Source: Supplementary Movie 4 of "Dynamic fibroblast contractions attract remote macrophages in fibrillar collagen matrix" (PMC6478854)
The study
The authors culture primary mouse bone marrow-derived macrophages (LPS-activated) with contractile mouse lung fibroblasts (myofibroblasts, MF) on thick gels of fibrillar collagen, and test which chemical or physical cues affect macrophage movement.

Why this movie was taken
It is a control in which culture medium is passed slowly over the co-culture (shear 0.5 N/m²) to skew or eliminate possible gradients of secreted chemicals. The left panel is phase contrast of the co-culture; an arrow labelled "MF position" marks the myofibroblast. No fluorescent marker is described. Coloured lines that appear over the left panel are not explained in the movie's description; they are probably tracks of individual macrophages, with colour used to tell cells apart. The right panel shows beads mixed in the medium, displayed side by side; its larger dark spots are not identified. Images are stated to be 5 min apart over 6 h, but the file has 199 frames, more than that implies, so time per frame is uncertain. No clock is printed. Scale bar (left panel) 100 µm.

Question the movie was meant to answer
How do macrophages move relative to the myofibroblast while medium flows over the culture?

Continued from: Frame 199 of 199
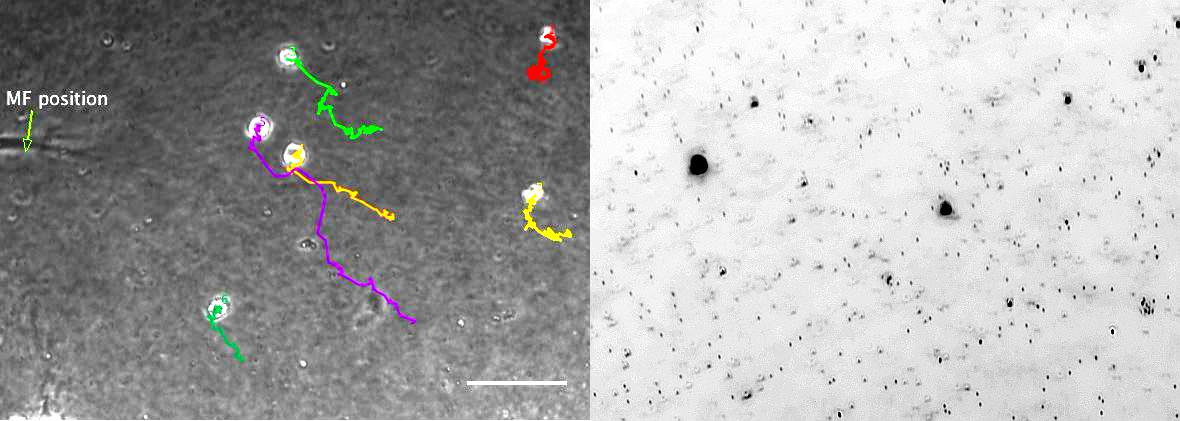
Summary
The myofibroblast grips fibrillar collagen, a system known from other work to carry contractile stress to cells far away, unlike linear elastic gels (PMC5331102). LPS-activated macrophages can sense such deformation through adhesions, or secreted factors through receptors. Here six compact macrophages begin roughly 250–480 µm from its process tip and crawl in bursts, each on its own schedule.

Time per frame is uncertain; if the file spans 6 h, 100 frames is about 3 h. Cell 5 moves first (frames 1–58), touches cell 4, then leaves it for the myofibroblast's side (81–93). Cells 5 and 4 advance strongly by frame 115, then hold. Cell 3 makes a late solo burst (157–182), and all hold at the end.

The collagen converges on the process at the same time. From frame 1 to 115, debris 90 µm from the tip closes in by about 70 µm, debris at 240 µm by 55 µm and at 440 µm by 40 µm. The forked tip draws back about 30 µm between frames 58 and 108. Both nearly stop by frame 115; later shifts are mostly uniform drift, and the prongs lengthen again. A branched cell, with rounded cells at its base, appears late at the lower edge.

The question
Under flow, three of six macrophages approach the myofibroblast, but none reaches it. From frame 1 to 199, cell 5 gains roughly 190 µm, cell 4 about 100 µm and cell 3 about 70 µm. Subtracting what debris at similar distances gains leaves very roughly 140, 50 and 20 µm of crawling. Bursts occur while neighbours or debris stay put (65, 83–85, 108–115, 167–171), so they are active. Cells 2 and 6 gain about as much as debris, and cell 1 gains nothing.

Beads stream throughout along one oblique heading, away from the myofibroblast's edge if the panels share an orientation. Drag therefore does not explain the approach. The bead panel's fixed spots stay still while the cell panel shifts by tens of micrometres, so the two may not be recorded in step.

The movie thus shows approach persisting under flow, inside a converging matrix, as a matrix-borne cue predicts. In the study's movie without flow, macrophage tracks converge on a myofibroblast from all sides. Bound chemoattractant, crawling against flow, or chance in three cells is not excluded, because there is no myofibroblast-free comparison under flow.

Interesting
1. Cells 5 and 4 stop advancing just as the collagen stops moving in (about 115). Macrophages may need ongoing deformation, not merely strained matrix; yet both stepped strongly as the inflow ended, so a lag or coincidence is possible. Confidence is low, from one field. Stopping the myofibroblast mid-approach by laser ablation, with beads embedded in the gel, would test it.

2. Macrophages alternate long holds with sudden steps while staying compact. Cells in other deformable fibrous matrices stretch fibres, then leap when adhesions fail and the matrix recoils (PMC6414652); macrophages in porous matrices can use an integrin-independent amoeboid mode (PMC6167950). The bursts are clear; the mechanism is a guess. Local fibre recoil behind a stepping cell, and integrin or myosin II inhibition, would separate these.

3. Cell 4 moves onto ground crossed by cell 5, after the two appear to touch (93–115). Cell 5 may have remodelled collagen or left a trail, or both may follow one fibre under tension. Confidence is low, from one pair. Fibre imaging and counts of path reuse against simulated random tracks would test it.

